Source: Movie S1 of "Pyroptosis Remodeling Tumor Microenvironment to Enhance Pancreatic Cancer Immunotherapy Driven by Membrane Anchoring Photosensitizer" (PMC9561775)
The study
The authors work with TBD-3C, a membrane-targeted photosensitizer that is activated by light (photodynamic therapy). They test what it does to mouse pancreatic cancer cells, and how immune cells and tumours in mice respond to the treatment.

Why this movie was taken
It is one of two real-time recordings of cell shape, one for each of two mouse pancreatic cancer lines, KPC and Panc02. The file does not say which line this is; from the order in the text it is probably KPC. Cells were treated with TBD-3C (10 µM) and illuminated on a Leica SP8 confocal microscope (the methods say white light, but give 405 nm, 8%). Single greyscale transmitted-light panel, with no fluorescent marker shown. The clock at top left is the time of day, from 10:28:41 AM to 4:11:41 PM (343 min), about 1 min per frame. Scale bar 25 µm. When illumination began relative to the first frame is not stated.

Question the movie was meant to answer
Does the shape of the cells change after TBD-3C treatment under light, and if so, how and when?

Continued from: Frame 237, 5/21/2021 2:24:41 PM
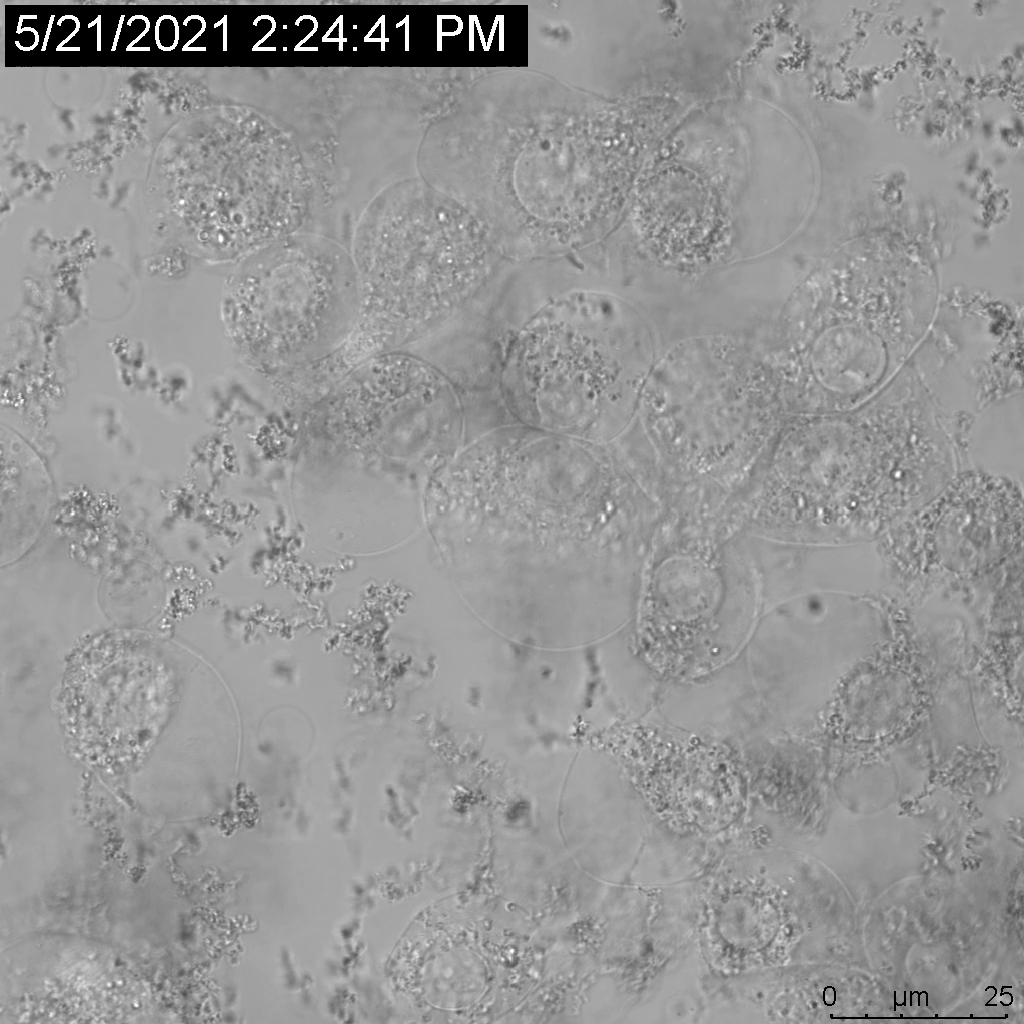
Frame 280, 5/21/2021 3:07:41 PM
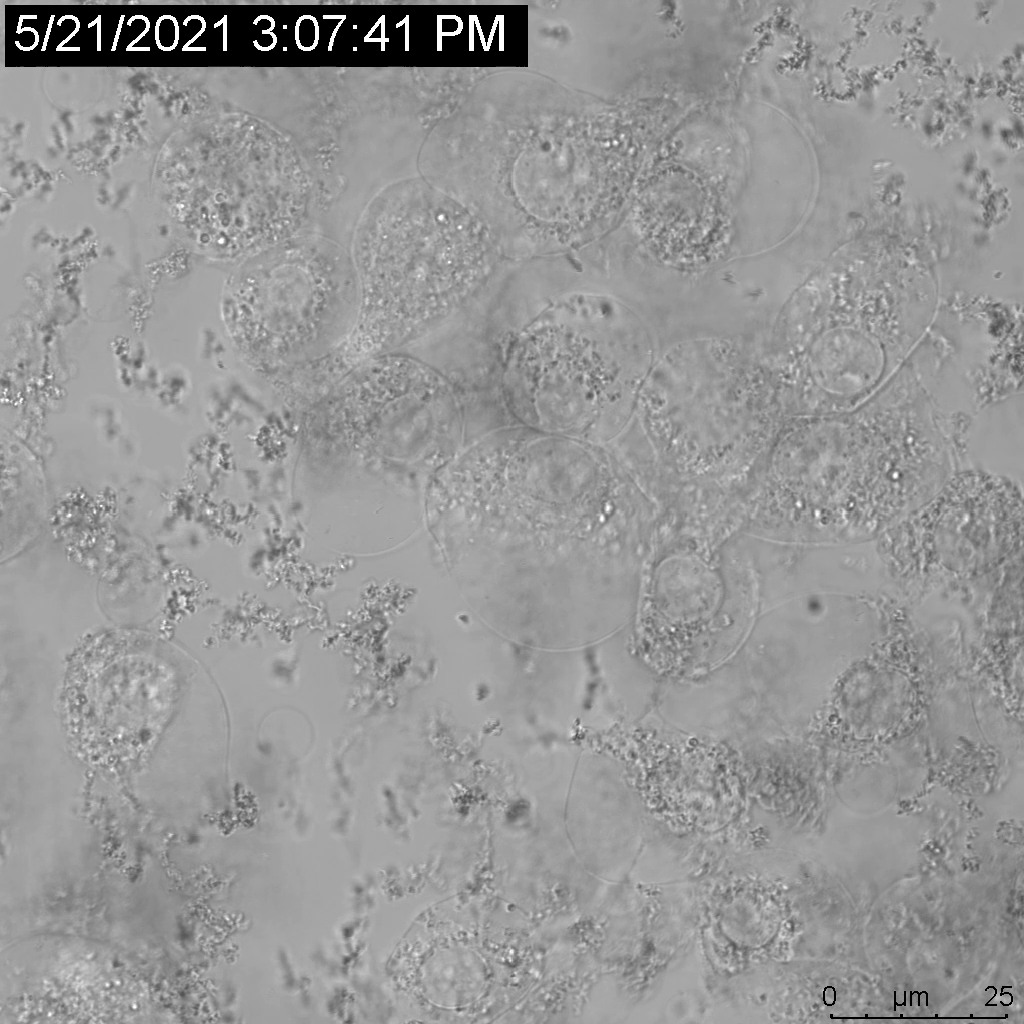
A few cells are slowly losing volume, while most stay in the passive swollen state. The lower-left cell's balloon edge creeps inward by roughly another 1.5 µm over 43 minutes, without a sudden step, and smaller inward shifts appear in the balloons of the cell cut off at the left border and the cell below the island. These edges move in different directions, each toward its own cell body, while nearby debris stays put. This strengthens the slow-deflation reading over stage drift, though focus could still contribute.

Probably soluble proteins are seeping out through a damaged membrane and water follows, or the balloon membrane is slowly relaxing. Abrupt rupture should collapse a balloon faster, and active bleb retraction would normally take minutes.

The late-responding cell's balloon barely changes, so leakage probably differs between cells. Nuclei remain whole, granules stay largely in place and no cell re-spreads, with no sign of recovery or apoptotic fragmentation.

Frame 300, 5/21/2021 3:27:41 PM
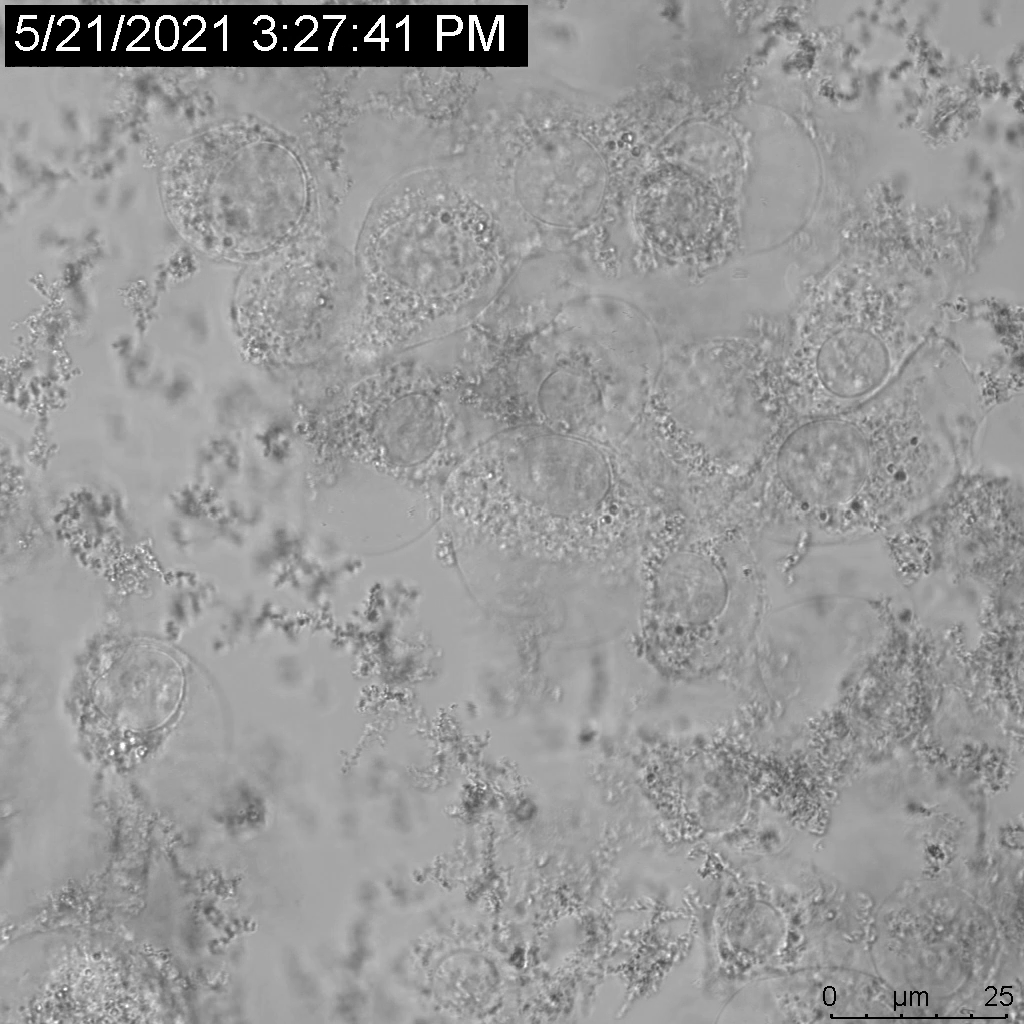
The cells stay in the swollen remnant state: for about the first 17 minutes granules, nuclei and most balloons barely change, and only the lower-left balloon's edge creeps in by about another micrometre, so slow leakage continues there and nothing suggests that volume control, motility or adhesion is returning. The abrupt change that begins at about 3:26 affects cells and surface debris together, with a sideways shift of just under 1 µm, so it is most likely a change of focal plane. Fading balloon edges, including the late-responding cell's, therefore do not show rupture, and slow deflation cannot be judged across this step.

The new plane does show the nuclei better. The upper-left cell, the elongated cell, the late-responding cell and the lower-left cell each have one large, smooth, rounded nucleus with a continuous outline, up to roughly 15 µm across, and granules crowded around it. Even hours after swelling began, these nuclei are neither shrunken nor fragmented, which further supports lytic injury over classical apoptosis. They may themselves be swollen, as nuclei often are in cells with leaky membranes, but focus prevents a size comparison over time.

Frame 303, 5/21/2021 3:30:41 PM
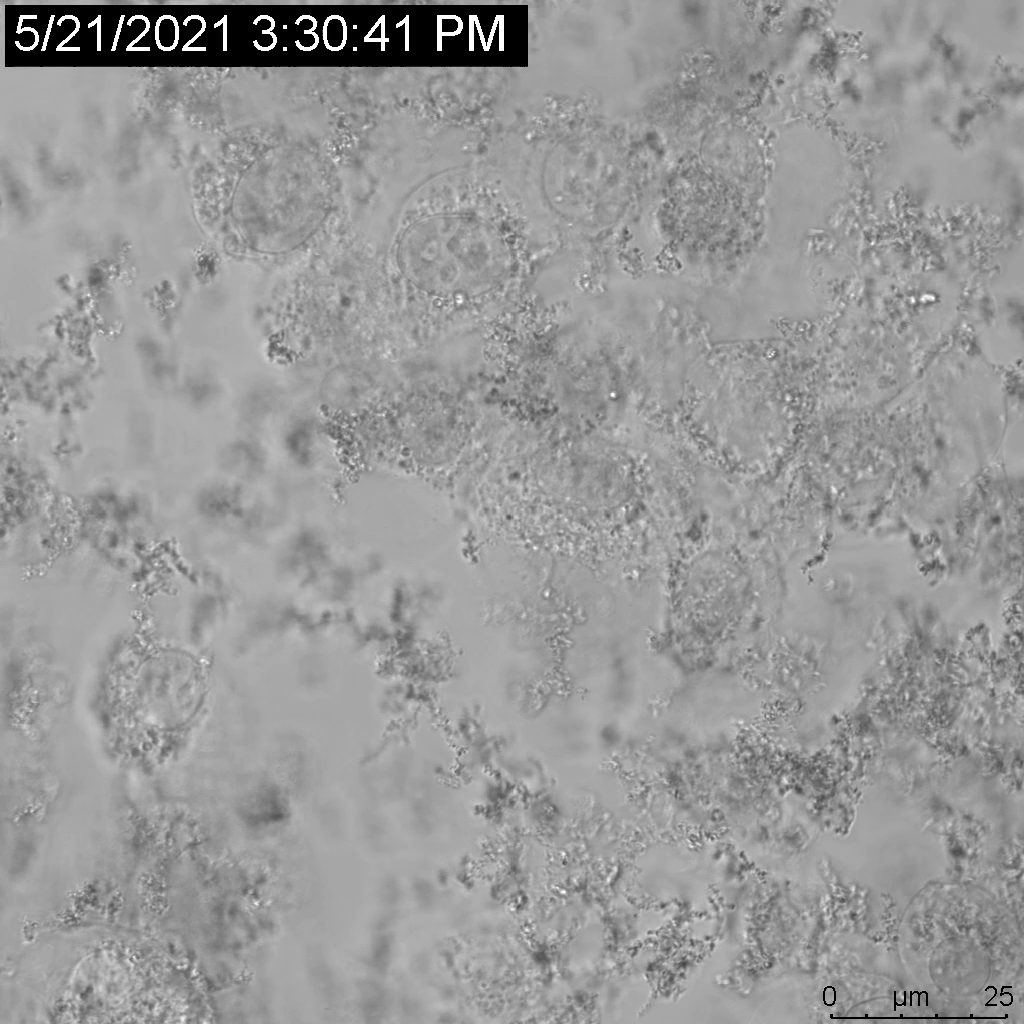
The cells show no clear biological change in these three minutes. Cells and debris slide together at a steady 1.1 µm per minute, a little over 3 µm in all, and the focal plane has moved, so this is stage and focus drift rather than migration or detachment. The fading of the lower-left cell's balloon and the large one in the upper chain therefore does not show bursting.

The new plane probably cuts nearer the glass, where granular cell margins and low-lying clusters now look sharper. The clusters between the cells are mostly clumps that settled out of the medium earlier, so they should not be read as pieces of the cells. No margin has re-spread. In the upper chain, one cell now shows a smooth nuclear outline about 16 µm across, enclosing rounded, clumped bodies that may be nucleoli or condensed chromatin. The nucleus is still a single piece, so the evidence continues to favour lytic injury over late apoptosis, but the clumping cannot be dated because this plane was not in view before.

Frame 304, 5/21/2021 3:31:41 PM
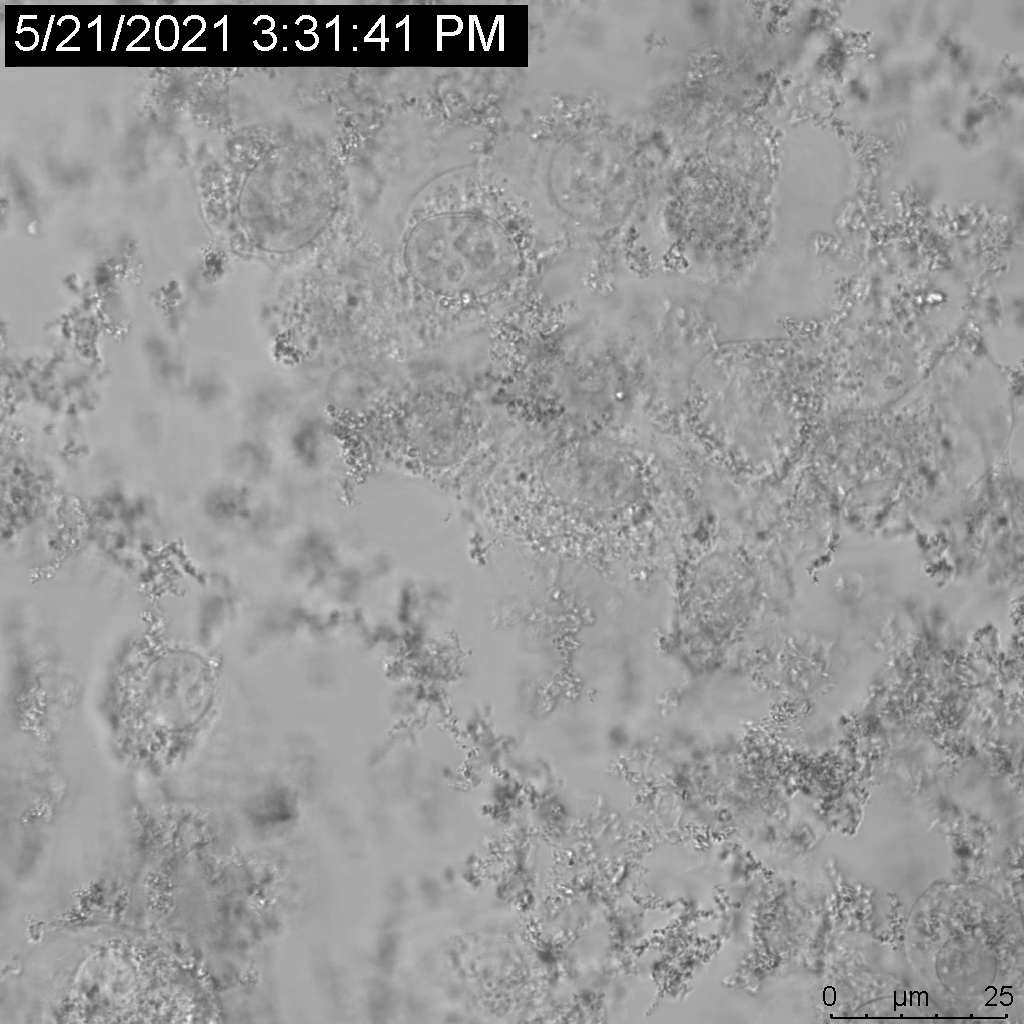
The cells do nothing measurable in this minute. Cell bodies, nuclei, beaded strands and surface debris all move the same way by about 1 to 1.5 µm, so the stage is still drifting and no cell is crawling or detaching.

Within that shared shift, the granules keep nearly the same pattern around the nucleus, most clearly in the rounded cell standing apart from the others. Submicron particles free in watery fluid would be expected to wander several micrometres in a minute by Brownian motion. The granules are therefore probably still held in a residual cytoskeletal or protein gel, perhaps stiffened by oxidative cross-linking, even though the cells swelled hours ago. Stalled motor transport from ATP loss would not by itself pin them this firmly.

The large nucleus in the upper chain keeps its smooth outline and internal clumps, a little crisper now, probably from focus. It shows no new condensation or fragmentation.

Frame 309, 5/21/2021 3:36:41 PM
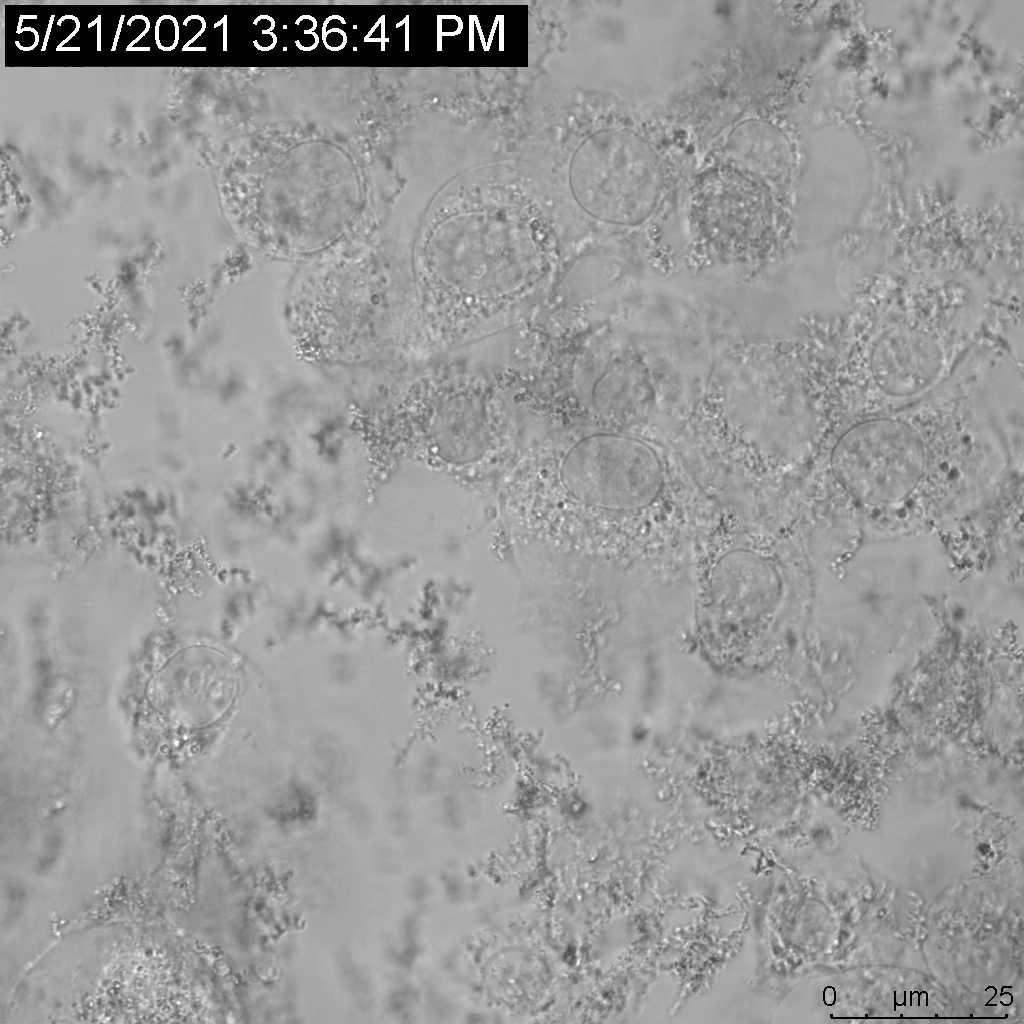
The cells still show no new shape change; the plane is drifting gradually through them, and all bodies and debris slide together by about 3 µm. What this adds is a wider survey of their nuclei. Around ten now have a smooth, continuous outline, mostly 10 to 15 µm across, including several in the island that were blurred before. None is visibly shrunken or broken into pieces, so the intact nucleus of the lytic pattern is shared across the field.

The clumps in the large upper-chain nucleus soften as its rim leaves focus, so they are not dispersing. Smooth envelope arcs return around that cell and the lower-left cell, confirming that their earlier fading was not rupture.

Small specks in the medium between cells appear in new places each minute, whereas granules inside the cells hold their pattern. That contrast supports the idea that a residual gel pins the granules, although the freely moving specks may be smaller or carried by fluid flow.

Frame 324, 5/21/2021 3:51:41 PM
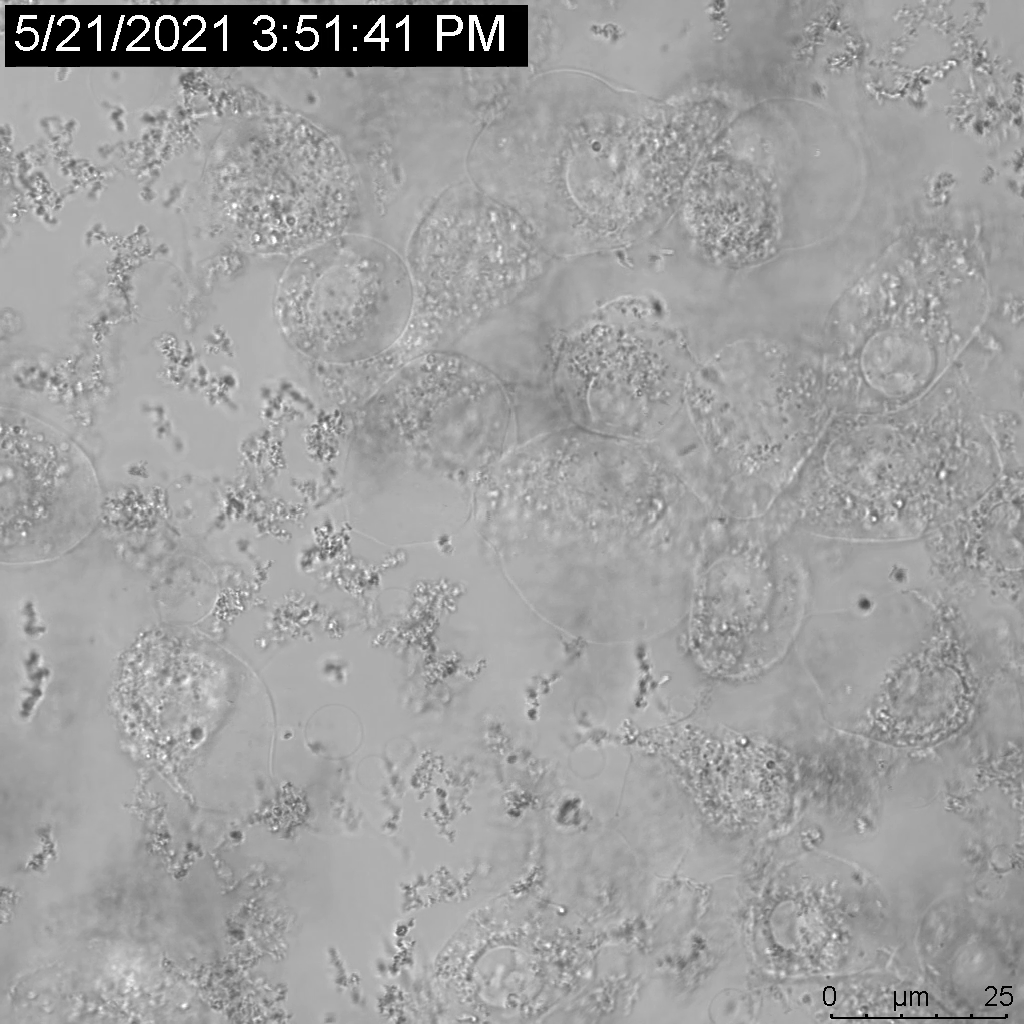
The cells are still swollen and their envelopes still closed, more than five hours after ballooning began. As the focal plane drifts through them, probably upward from the glass, smooth contours sharpen gradually around the cell at the left border, the upper chain and the middle of the island, where the clear balloon still spans nearly 30 µm. This return over about ten minutes is optical, not renewed swelling, and supports the view that the earlier fading was not rupture. A continuous outline still does not prove the membrane is impermeable.

Thin, clear vesicles up to about 8 µm across also come back into view beside the lower-left cell, apart from any cell body. Similar vesicles formed there as beads along the cell's thin processes during the first swelling, when those processes ballooned locally, so these are probably the same ones. If so, small closed pieces of plasma membrane without organelles have lasted for hours, resealed or never torn. The granular clusters around them came from the medium and are a separate thing.

Several nuclei look smaller or covered by granules because the plane probably cuts their upper caps, so this is not evidence of condensation.

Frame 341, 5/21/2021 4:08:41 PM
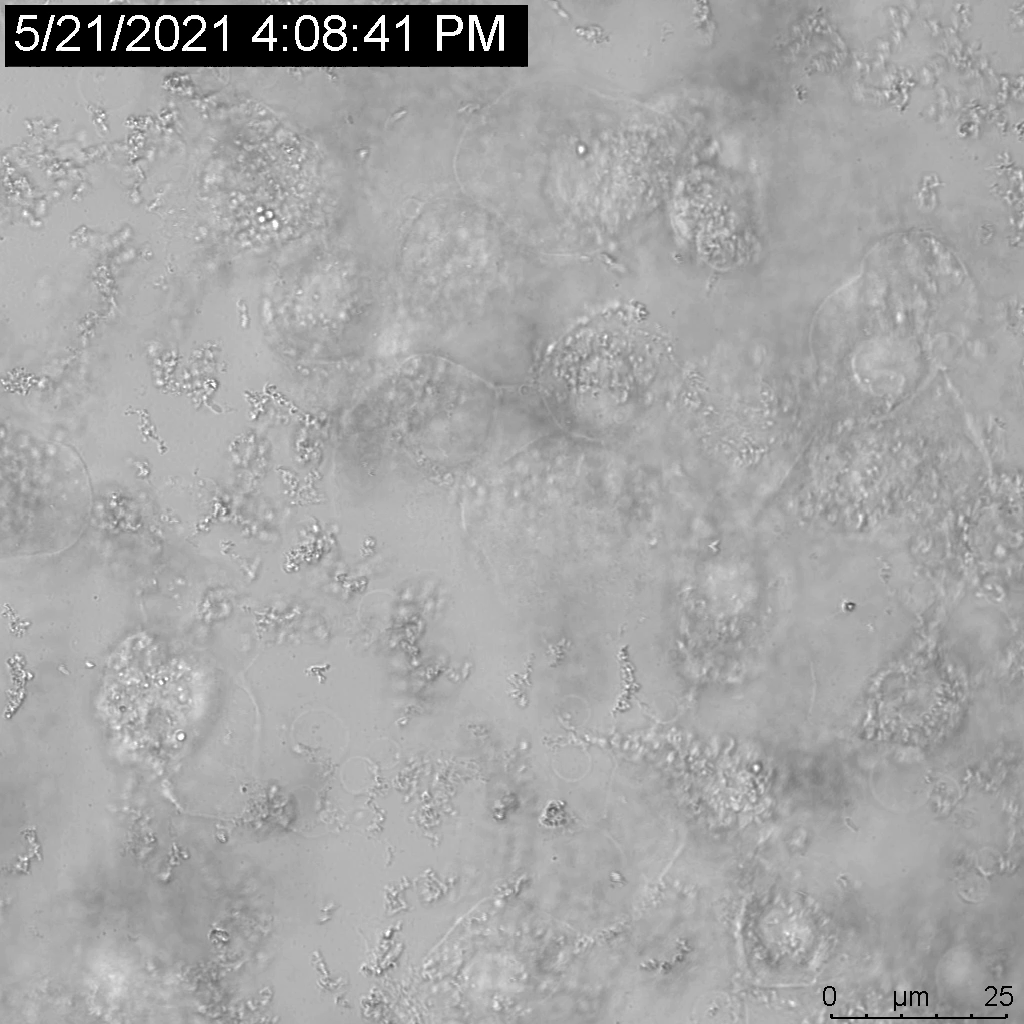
The cells show no new shape change over these 17 minutes and remain swollen, passive remnants. The late-responding cell's balloon fades gradually between about 3:54 and 4:05, but its flank stays in place, and the nuclei and envelopes of other cells blur in parallel while everything slides about 2 µm together. Droplets inside cells turn from dark to bright at the same time, as refractile lipid droplets do when focus passes through them. Drift therefore explains the fading better than rupture, although a leak in this balloon can no longer be judged. Closed arcs persist at the left-border and lower-left cells, and nothing re-spreads.

Some specks in the medium are rods roughly 2 to 3 µm long that appear in different places from frame to frame. They could be motile bacteria or drifting crystals or debris; this movie cannot tell. If they swim or are carried by flow, they are a poor comparison for the granules inside cells, so my earlier contrast was weaker evidence for a residual gel than I suggested.

